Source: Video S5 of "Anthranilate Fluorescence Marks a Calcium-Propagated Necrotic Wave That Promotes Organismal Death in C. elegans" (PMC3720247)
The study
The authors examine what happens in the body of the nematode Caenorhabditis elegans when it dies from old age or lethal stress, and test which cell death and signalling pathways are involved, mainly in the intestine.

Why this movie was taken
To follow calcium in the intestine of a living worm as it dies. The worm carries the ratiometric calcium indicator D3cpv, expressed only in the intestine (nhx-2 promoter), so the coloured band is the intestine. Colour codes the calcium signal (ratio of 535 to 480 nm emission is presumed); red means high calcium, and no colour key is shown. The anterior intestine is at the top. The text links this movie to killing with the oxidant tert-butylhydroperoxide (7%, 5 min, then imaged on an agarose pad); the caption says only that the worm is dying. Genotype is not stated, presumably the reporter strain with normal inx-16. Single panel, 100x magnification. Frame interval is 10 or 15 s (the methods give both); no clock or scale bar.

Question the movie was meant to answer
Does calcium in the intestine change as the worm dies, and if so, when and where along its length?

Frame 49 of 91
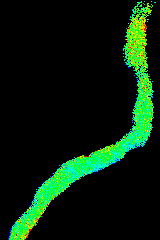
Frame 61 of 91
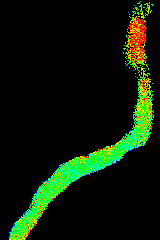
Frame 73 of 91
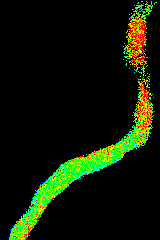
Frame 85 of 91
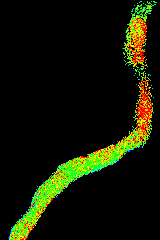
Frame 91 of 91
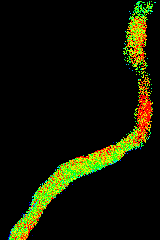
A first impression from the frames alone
A steep, nearly stationary calcium boundary forms at the bend. Cells ahead of the bend reach the top of the scale while those just past the narrow segment stay at intermediate to intermediate-high values. From about frame 73 the step stays in almost the same place, although the overload had moved through the second stretch during frames 60-80. It sits where the tube narrows, possibly a junction between cell rings. A slow wave that stalls at one junction could mean weaker gap-junction coupling there, closure of junctions by high calcium or acid, or more resistant cells behind. From established work, gap junctions can close under high calcium or low pH, so dying cells might wall themselves off; that is not shown here. The movie may simply end too soon, or the bend may lie at a different focal depth.

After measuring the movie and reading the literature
Calcium step at the bend lags, not walled off
In one dying worm, gut calcium rose sooner and faster in front of a bend than behind it, leaving a steep and nearly fixed step, but calcium behind the step was still rising when filming ended, so a lasting stall is not shown.

What could not be tested comes first: cell borders are unmarked, coupling was not measured, and this worm was not filmed longer. There is one calcium movie and one worm.

The gut is a tube of coupled cells, and at death calcium rises from the head end backwards. The first reader saw a sharp edge at the bend and asked whether the wave had stalled, perhaps because dying cells sealed themselves off.

The edge is real. It grows from zero above baseline to about 0.15 of the colour scale by frame 73, with nothing as large farther back, and persists along the tube's centre. A small fixed pattern was there from the start, and the cells ahead clip at the top of the scale, so its late size is unreliable. Its midpoint sits near 131 px from frame 51, then creeps about 6 px. It did not travel and then stop. Across the bend, the delay per pixel is several times that ahead or behind, so there is a local hold-up in this worm.

It is not a wall within the film. All 52 bins behind it rise over the last 15 frames. Some evidence points the other way: the rise beside the step slows in the last ten frames, while tissue farther back keeps its pace, and high contours nearly stop. The nearly simultaneous low-level rise behind may be general drift, so I no longer count it as proof that the wave crossed.

The paper supplies the longer view. Figure S13B matches this film in timing and all three curves, an inference; its posterior is still climbing at about 1,380 s. In Figure 6C, averaged to 2,000 s, the posterior catches the anterior, whereas inx-16 posterior stays near baseline. The authors' model already passes calcium from cell to cell, so stepwise advance is expected. Yet their mean fluorescence spread flattens near 63% of gut length, so incomplete waves are possible.

The likeliest reading is a wave caught part-way with one place of extra delay. Healing-over by junction closure is known elsewhere, but here the step forms before the cells ahead are overloaded. Weak coupling, resistant cells and optics at the bend remain open as causes of the delay. Nearest known is the source paper itself; only the position and near-fixity of this one step are left, and the searches returned no report of such a stall.

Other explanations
1. Optics and display make or exaggerate the step: as whole cause 10%. For: raw 0.03 step at frame 1; hue across the tube depends on its orientation (0.39 to 0.19 past the bend, flat before it); late clipping; the step lies at the bend. Against: baseline-subtracted step grows from 0 to 0.15; a focus change cannot be excluded without the raw channels.
2. Constantly lower coupling at one ring border as main cause of a real stop: 12%. For: delay per px there is several times that on either side; late slowing beside the step; inx-16 worms fail to spread. Against: no borders marked; 52 of 52 bins behind still rise.
3. Junctions closing under high calcium or acid, walling off dying cells: 4%. For: healing-over is established in other tissues; late slowing fits. Against: step already present at frames 51-61, when cells ahead are at mid-scale; Figure 6C catch-up. S6 acid reaches the whole length, which does not test closure directly.
4. More resistant cells behind, without junction change: 4% alone. For: slower rise behind. Against: none decisive; not separable here.

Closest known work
Nearest: PMC3720247 (source, opened). Same wave and, by inference, same film in S13B; model of cell-by-cell spread. Left as new: only the position, near-fixity and local delay of one step in one worm.
PMC5863043 (opened in passages): front-to-back muscle calcium and gut death-fluorescence waves after tBOOH; no gut calcium; no stall in passages read.
PMC3920094 (opened in passages): INX-16 at intestinal cell contacts; no death data.
PMC10815820 (opened in passages): calcium or acid uncoupling isolates injured coupled cells (healing-over); not worm gut.
PMC10598858 (abstract opening only): calcium-dependent astrocyte uncoupling; different tissue.

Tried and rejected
Stall after travel: rejected, midpoint already near 131 px by frame 51. Complete halt during the film: rejected, 52 of 52 bins behind rise over frames 77-91. Pure static artefact: rejected by baseline subtraction. 10 s interval: anterior and middle fits to S13B are worse (r 0.956, 0.978) than at 15 s; posterior does not discriminate. My earlier argument that low contours crossing the site prove the wave crossed is withdrawn: they rise almost at once behind it. My earlier claim that the step is the only large one holds only behind x~160 px. Bootstrap speeds gave no value at most high thresholds and were not used. Visible-case check: a front tracker on S2 moved from column 445 to 157 over frames 3-15, though from a second focus.

